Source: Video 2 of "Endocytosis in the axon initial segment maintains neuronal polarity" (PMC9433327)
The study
The authors use the PVD sensory neuron of living C. elegans, which has a highly branched dendrite and a single unbranched axon, to ask how membrane proteins are kept in the axon or dendrite compartment. The axon initial segment (AIS) is the boundary zone between the two; in PVD they define it as the stretch of axon between the last dendritic branch and the point of entry into the ventral nerve cord.

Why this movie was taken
It belongs to the description of DMA-1 vesicle traffic, and a companion movie shows the dendrite. DMA-1, a transmembrane receptor involved in dendrite branching, is tagged with GFP at its endogenous gene. No mutation or treatment is stated. Worms were generally imaged as anaesthetised L4 hermaphrodites on a spinning-disk confocal. Single panel, greyscale, apparently inverted so that dark means more GFP. Cell body/dendrite side is on the left. Clock runs 0 to 59.4 s, about 0.6 s per frame if evenly spaced. Scale bar 2 µm.

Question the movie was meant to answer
How does DMA-1-GFP signal in the AIS behave over about one minute?

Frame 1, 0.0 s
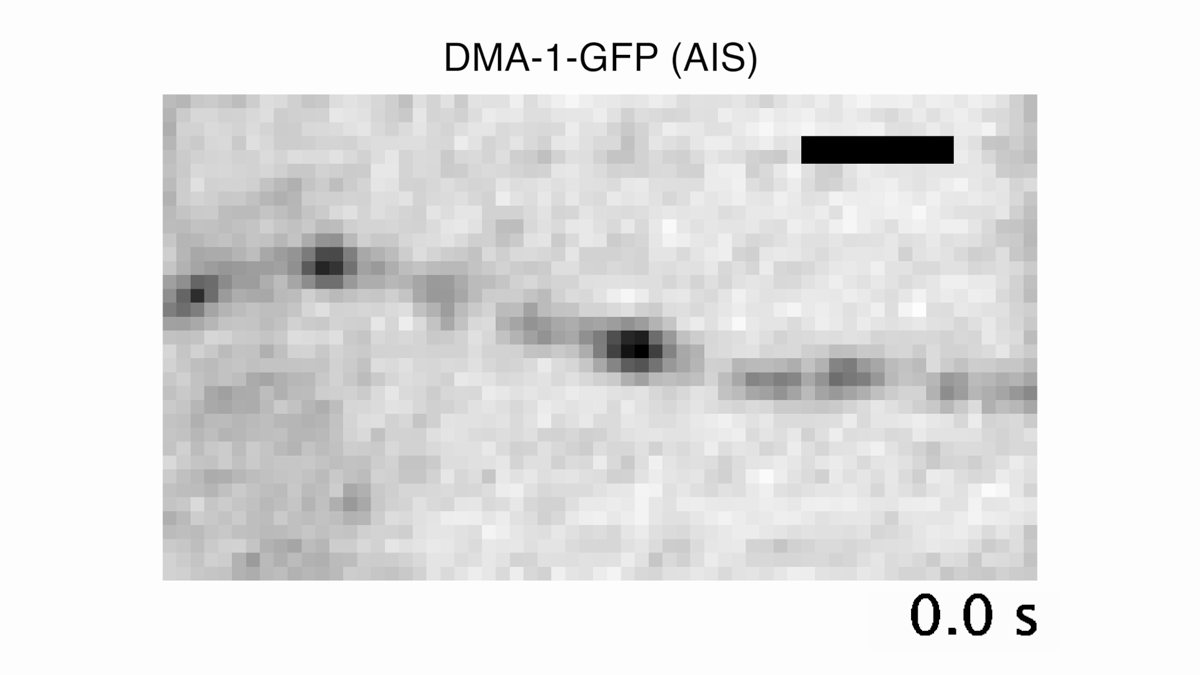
PVD senses harsh touch through a large branched dendrite and sends its output along one unbranched axon, so its membrane proteins must be sorted between the two. DMA-1 belongs in the dendrite, where other work shows that it binds an adhesion complex including SAX-7 and MNR-1 on the skin and drives branching. Motors carry newly made receptor from the cell body in vesicles along microtubules, and endocytosis can retrieve it from the surface. The AIS lies where receptor could leak into the axon, by misrouted vesicles or by diffusion in the plasma membrane. Because GFP sits on the endogenous protein, the movie reports DMA-1 near its normal level, and tests whether receptor here moves through, turns back or stays put.

At the start, DMA-1 is already present in the AIS, mostly concentrated in three compact puncta, two toward the cell body and the strongest about 4 µm farther along the axon. Weaker, patchy signal links them and continues distally. The puncta are near the resolution limit, so they are probably vesicles or endosomes, though clusters at the surface are possible; the faint signal could be surface receptor or small, unresolved carriers. One frame cannot show direction or mobility, so persistence and displacement over the coming seconds will be the test.

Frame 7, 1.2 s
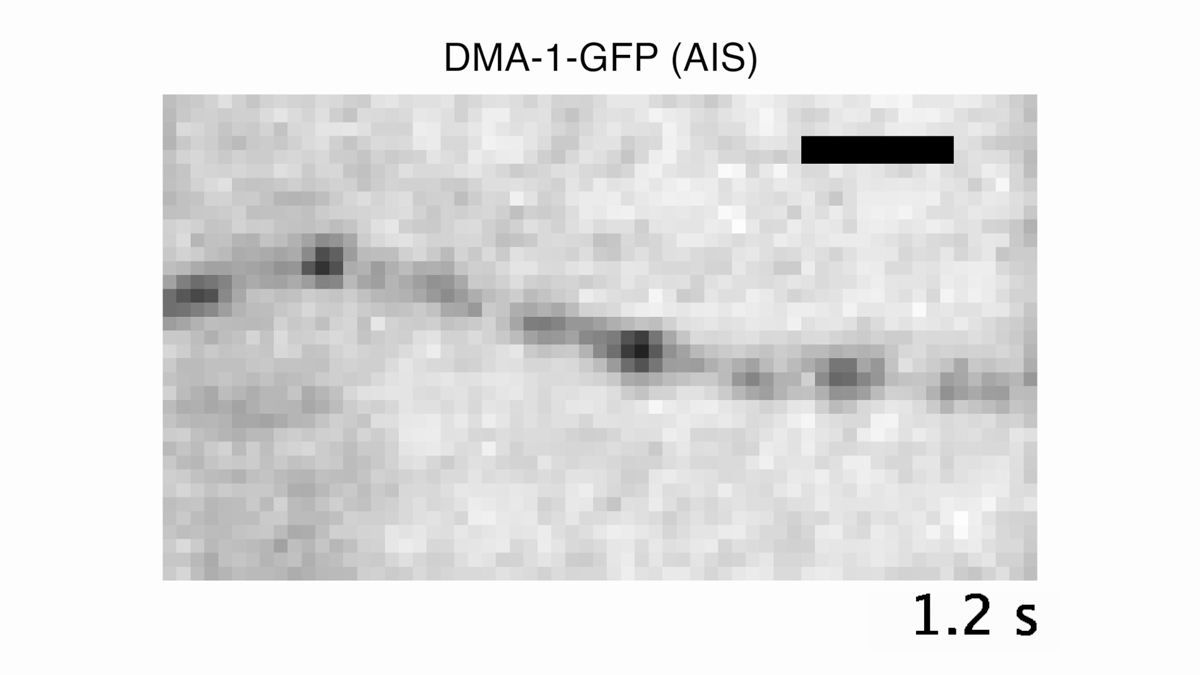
The AIS holds its DMA-1 in place over this first interval. All three strong puncta stay within about 0.2 µm of their starting positions, and the fainter patches beyond them keep roughly the same spacing. Vesicles driven continuously by kinesin or dynein typically move at about 0.5–2 µm/s, so they would have shifted by roughly 0.6–2.4 µm. These puncta are therefore not on a sustained run in either direction. They could be endosomes or vesicles that are tethered or paused between runs, or receptor clustered at the surface; 1.2 s is too short to tell a pause from stable anchoring.

The weak signal just on the cell-body side of the strongest punctum looks slightly more continuous with it, but the change is close to frame-to-frame noise, so it is not evidence that a carrier arrived or that the punctum shed material. No DMA-1 carrier can be followed crossing the AIS so far.

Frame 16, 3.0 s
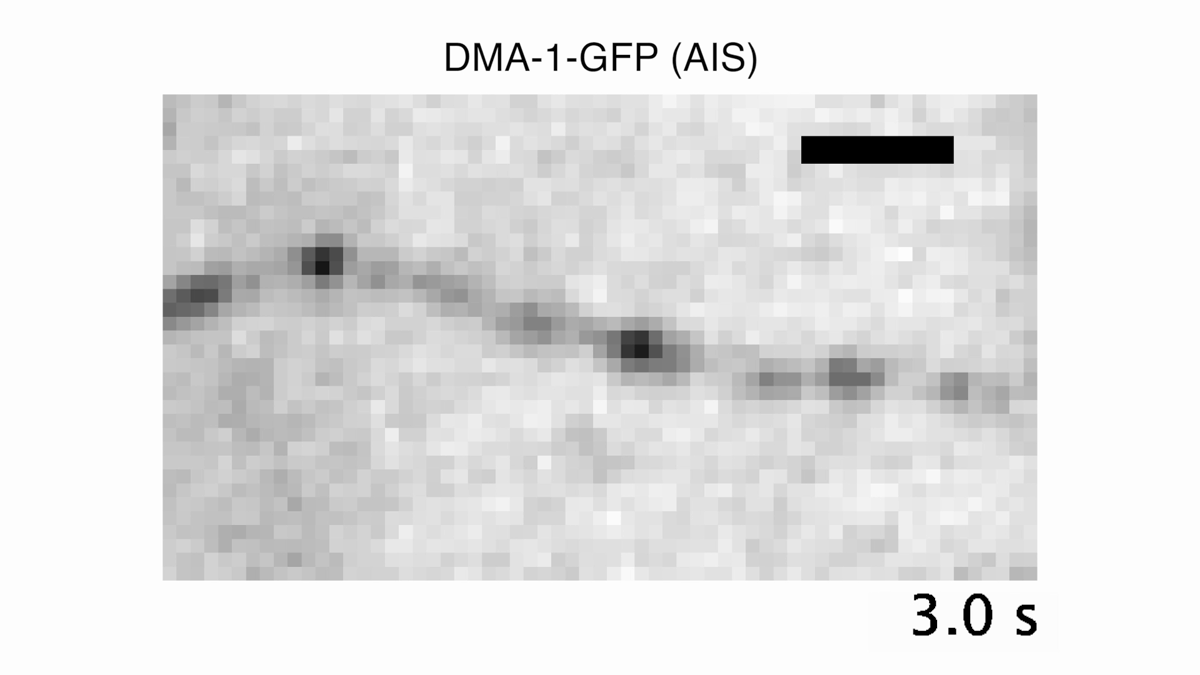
DMA-1 remains parked in the AIS. The three strong puncta have now held position for 3 s, within about one pixel (roughly 0.2 µm), and the weaker spot about 2.7 µm beyond the strongest one has stayed put as well. A motor-driven vesicle would typically cover 1.5–6 µm in that time, so a brief pause between runs is becoming less likely for all four, though pauses of several seconds are known for axonal cargo. Tethering to the cytoskeleton, docking as an endosome, or clustering at the membrane would all fit.

The fainter receptor signal between the puncta varies in strength, and a gap midway along the segment looks more filled by 3.0 s. No spot can be followed into it from either side, so this is probably noise, or small carriers or surface receptor too dim to resolve. The puncta neither split, merge nor clearly fade, so there is no visible sign of fusion, fission or retrieval yet.

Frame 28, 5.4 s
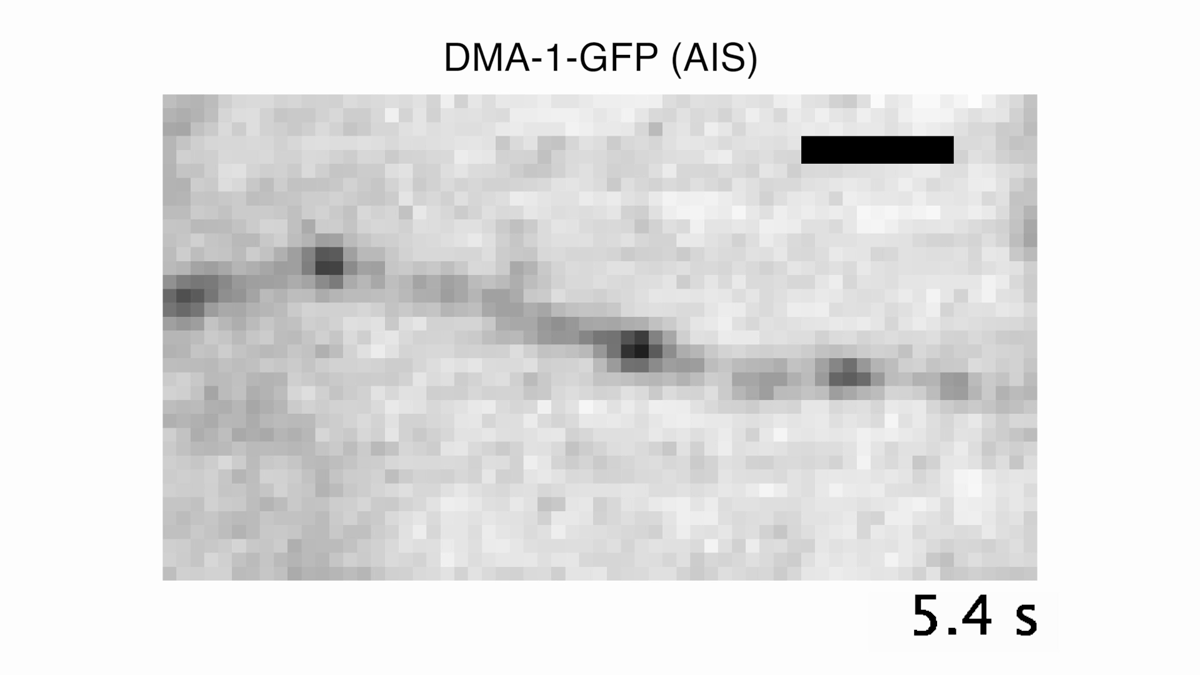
DMA-1 is still being held in the AIS rather than carried through it. The three strong puncta and the weaker distal spot have now kept their positions, to within about 0.2 µm, for 5.4 s, which favours lasting attachment, as tethered endosomes or surface clusters, over short pauses between motor runs.

The faint receptor signal between the second and strongest puncta keeps changing without travelling. The midway gap reopens at 3.6 s and then partly refills, while a weak patch beside it brightens and blurs, wandering only about 0.3 µm with no net direction. That back-and-forth supports the earlier reading that the filling was not an arriving carrier. Dim surface receptor or small vesicles jostling locally would fit, as would noise.

The second and strongest puncta both look slightly weaker by 5.4 s, each by roughly a tenth, and nothing is seen leaving either. A shared loss this small fits bleaching or noise better than removal of receptor from one site.

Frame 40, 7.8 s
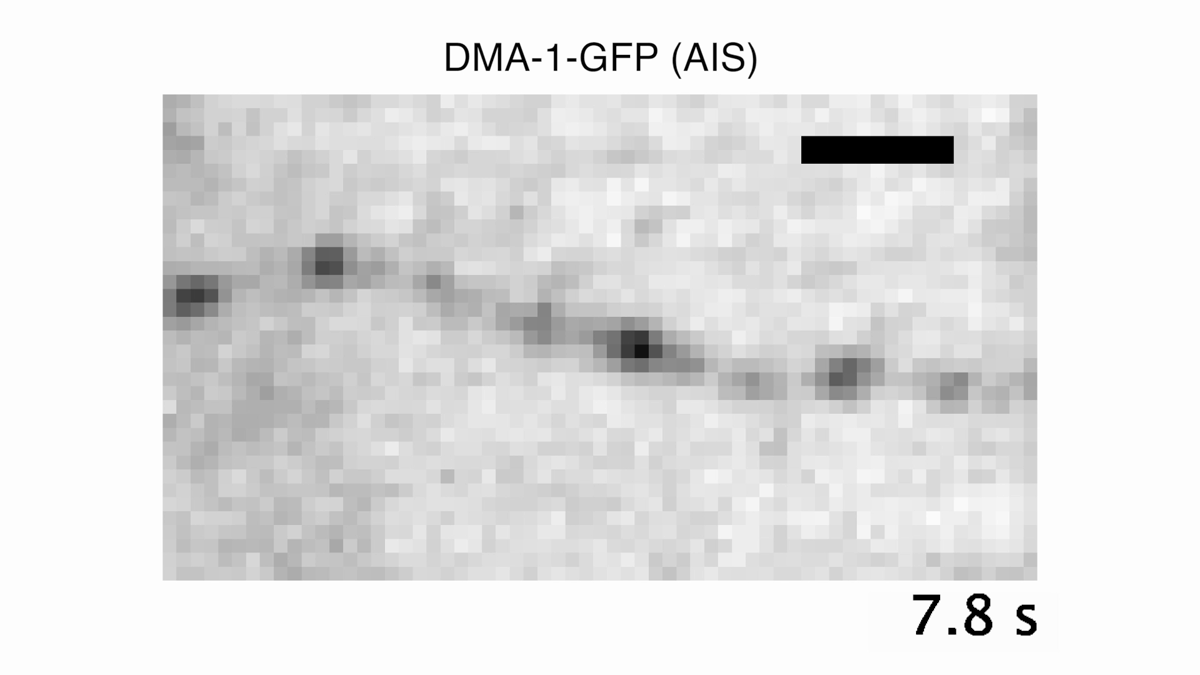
The AIS still confines its DMA-1. The three strong puncta and the weaker distal spot have stayed within about 0.2 µm for 7.8 s, with no run in either direction. Lack of motor drive alone may not explain this, since a loose small vesicle, or receptor diffusing freely in the membrane, would probably have wandered or spread by several tenths of a micrometre or more. Something probably holds each cluster: a cytoskeletal tether (in cultured mammalian neurons, recruiting myosin-V to axon-entering cargo anchors it at actin-rich spots in the AIS [PMC5581344]) or a fixed membrane site, such as one where receptor is being endocytosed. The movie cannot yet separate these.

The second punctum is no longer fading clearly, but it has not regained its starting strength either, so a small loss of receptor signal cannot be told from fluctuation. The faint stretch beyond it breaks into patches again by 7.2 s. One patch, about 1.2 µm on the cell-body side of the strongest punctum, keeps showing up at nearly the same place, suggesting dim, locally held receptor rather than a passing carrier.

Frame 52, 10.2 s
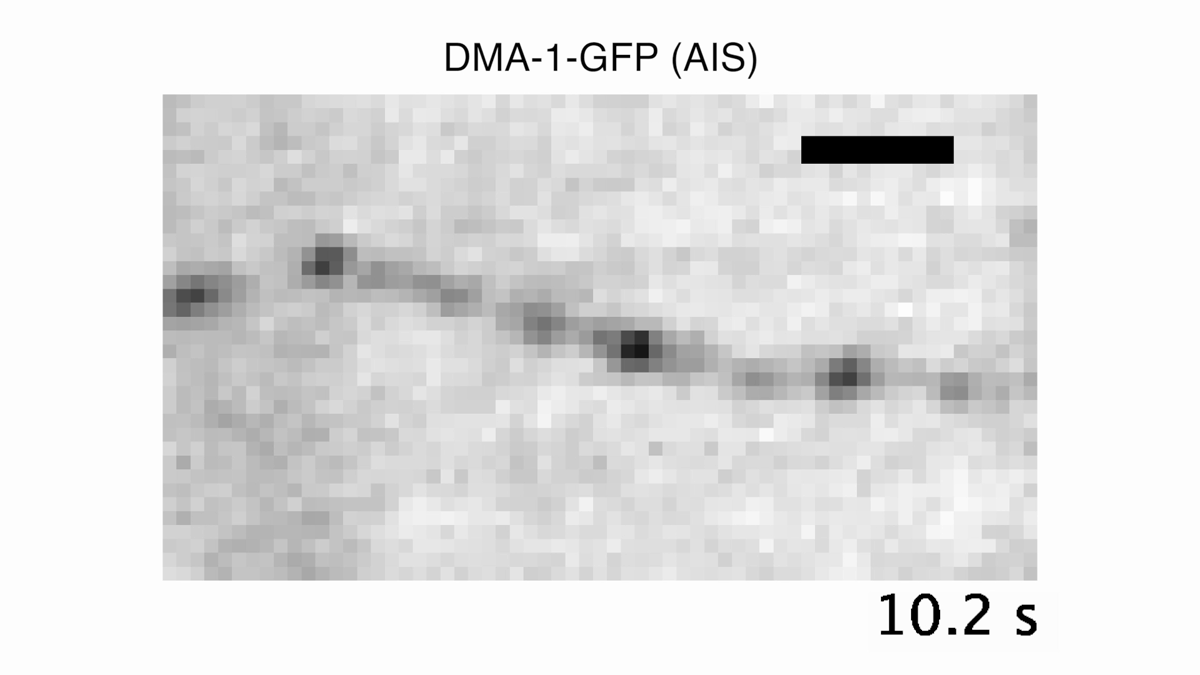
The AIS keeps holding its DMA-1: the three strong puncta and the weaker distal spot, which dims at 9.0 s and recovers, are still within about 0.2 µm of where they began at 10.2 s. The punctum nearest the cell body stretches briefly along the axon at 9.0 s and then becomes compact again. Nothing travels on from it, so jitter or a dim neighbour fits better than a budding carrier.

The faint receptor beyond the second punctum changes most. A small spot blurs into an almost continuous band at 9.0–9.6 s, then re-forms about 0.3 µm farther along, too little displacement, and too poorly tracked, to call transport. A low-level surface pool along the shaft, with a few small vesicles, could produce this.

In other cells, productive clathrin pits typically last tens of seconds to a minute or two, so 10 s of stability fits pits as well as tethered endosomes; disappearance of puncta later could help separate them.

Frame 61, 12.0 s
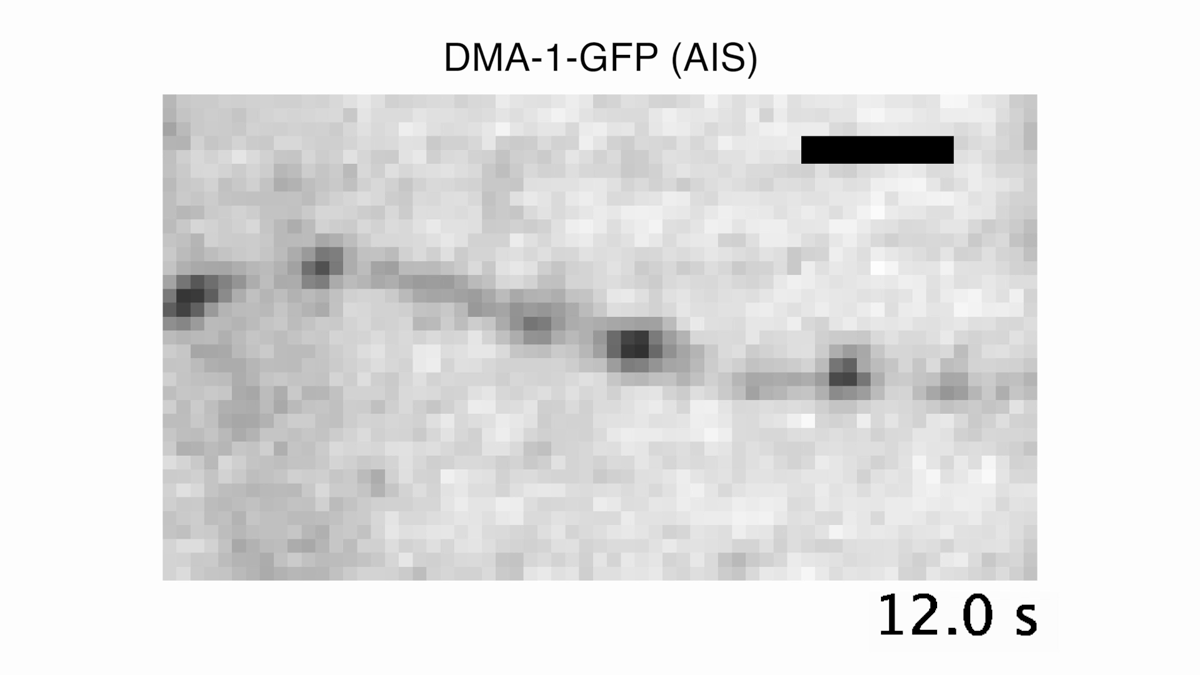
The AIS still holds its DMA-1 in place: by 12.0 s the three strong puncta and the weaker distal spot remain within about 0.2 µm of their sites, and none makes a run. The punctum nearest the cell body looks stronger at 12.0 s, but no carrier is seen joining it. Because it sits at the edge of the view, an arrival from the cell-body side cannot be excluded, though a focus change or noise is as likely.

The faint receptor beyond the second punctum again shifts from patches to a nearly continuous band reaching the fixed dim patch before the strongest punctum. With no spot advancing along it, this fits a low-level surface pool, perhaps with unresolved vesicles, better than a passing carrier.

A stationary punctum need not hold the same molecules throughout. If these are surface clusters, receptor could exchange with that dim pool while the site stays fixed; bleaching a punctum and watching recovery would test this, whereas position alone cannot.

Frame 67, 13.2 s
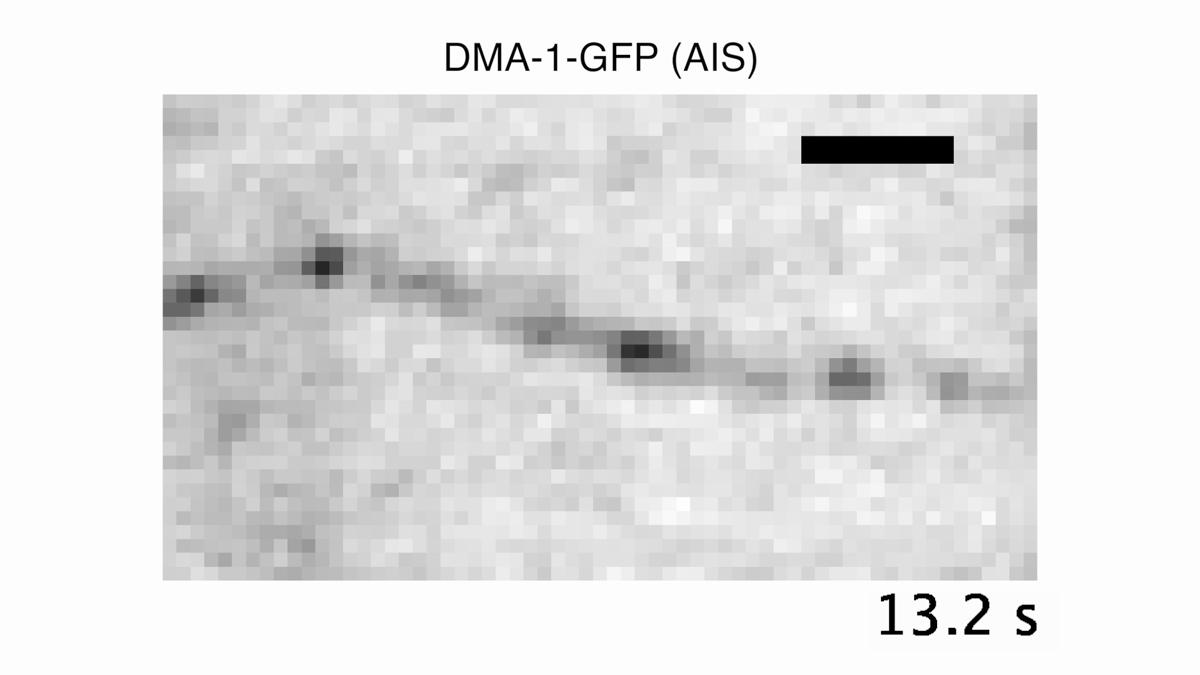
The AIS still holds its DMA-1 at fixed sites, with the three strong puncta and the weaker distal spot within about one pixel (0.2 µm) of where they were at 12.0 s. The punctum nearest the cell body loses its brief extra strength, so that gain was probably fluctuation rather than a lasting delivery of receptor. The second punctum strengthens meanwhile, but no spot crosses between them, so this is not evidence of transfer.

The strongest punctum looks stretched distally at 13.2 s, and faint receptor now bridges the gap to the dim patch about 1.5 µm beyond. The stretch comes from a weak shoulder about 0.6 µm beyond the punctum that has been there since the first seconds, no weaker at 1.8–2.4 s than now, and the dim patch was also already present. Nothing advances from one to the other. A budding carrier is therefore not shown; a dim, unresolved neighbour, held beside the punctum in a low-level pool that is probably partly in the plasma membrane, fits better.

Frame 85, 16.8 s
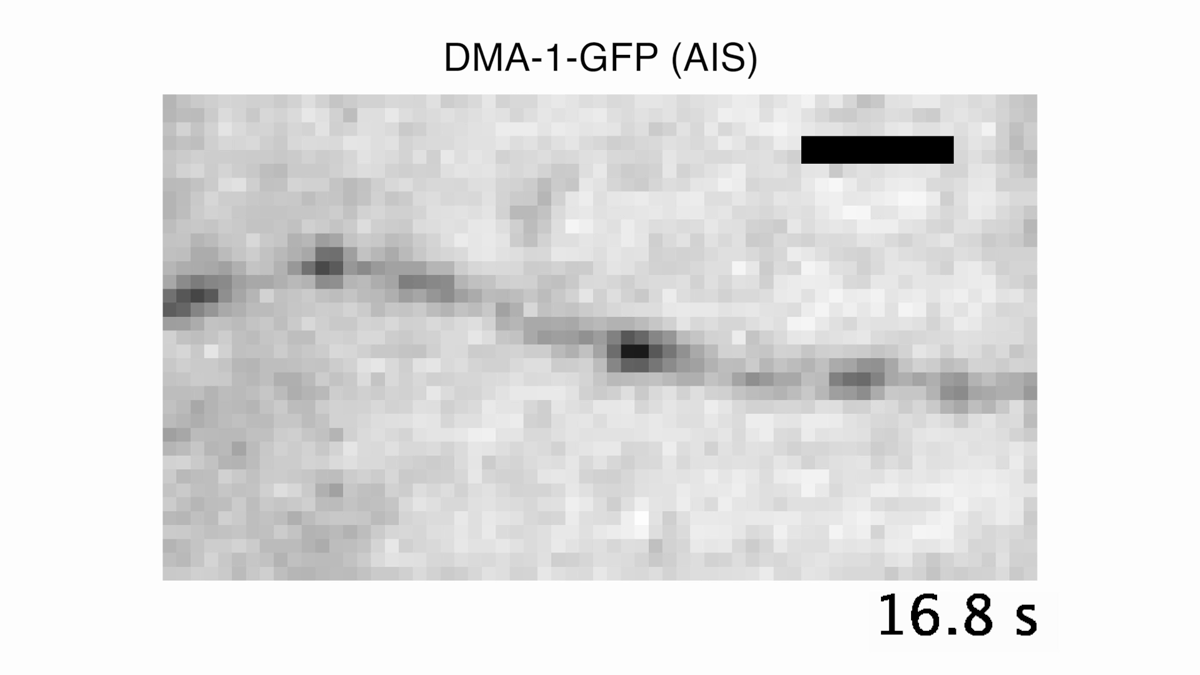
The AIS still holds DMA-1 at fixed sites: through 16.8 s the three strong puncta and the weaker distal spot stay within about one pixel (0.2 µm) of their positions, and none makes a run. The strongest punctum's distal shoulder neither detaches nor advances, varying only within frame-to-frame noise, and the dim patch beyond it stays put, so the budding-tubule idea loses further support.

Between the second and strongest puncta, the faint receptor signal opens a gap at 15.6 s that is bridged again at 16.2 s, with no spot followed into or out of it. So brief a gap in such weak signal is probably noise rather than a real clearing of membrane. From 14.4 s, a dim patch about 1.3 µm beyond the second punctum keeps recurring at nearly the same place, perhaps a smaller held cluster or vesicle. The second punctum is weaker from 15.0 s than at 13.2 s and is now at about 70% of its starting strength, against nearly 90% for the strongest. Receptor may be leaving that site in amounts too small to resolve, but nothing visibly leaves it, so retrieval is not shown.

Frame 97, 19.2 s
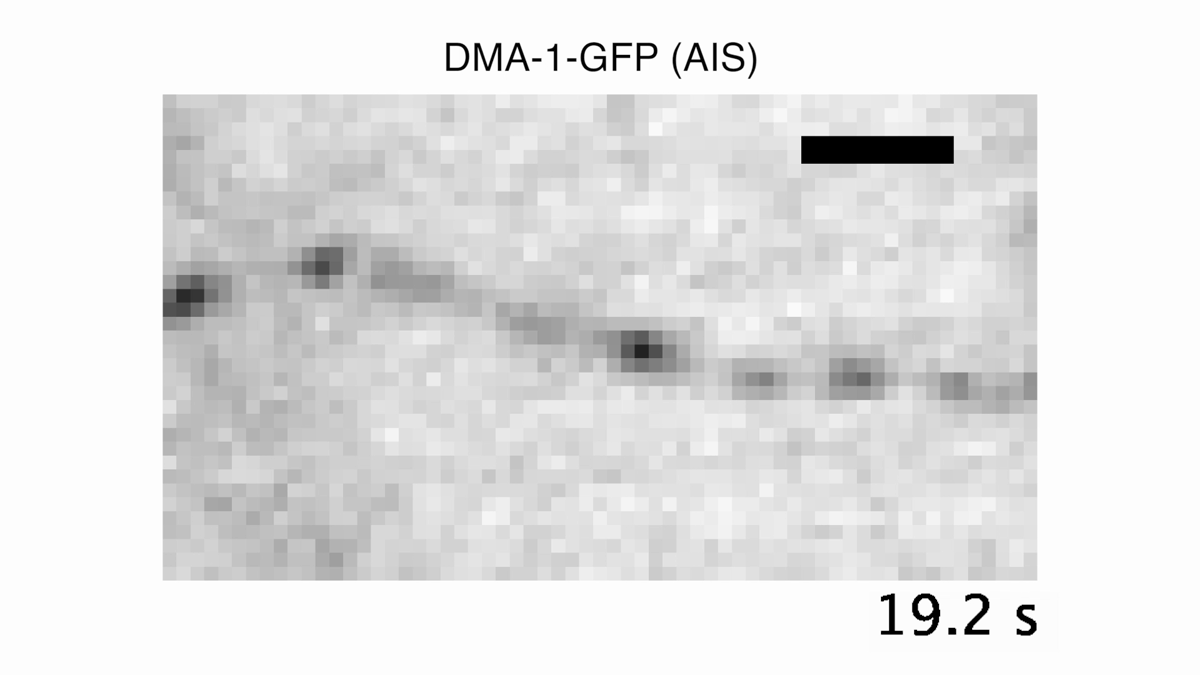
The AIS still keeps DMA-1 at fixed sites through 19.2 s. The three strong puncta and the weaker distal spot stay within about one pixel (0.2 µm) of their positions, with no run toward the cell body or the distal axon.

The strongest punctum's distal shoulder remains at the same distance, only slightly fainter by 19.2 s. The dim patch about 1.5 µm beyond the punctum stands out more clearly at 18.6–19.2 s, but it was already there and no spot crosses the gap to it. Receptor transfer by a budding carrier is therefore not shown. A small held cluster or endosome, seen against fluctuating faint signal, would fit better.

The punctum at the cell-body edge becomes more compact from 18.6 s, and the second weakens at 18.0 s and recovers, though only to about three quarters of its starting strength. That rebound argues against retrieval having emptied the second site at 18.0 s, while a slow net loss from it, by bleaching or by exchange of receptor at a fixed site, remains possible.

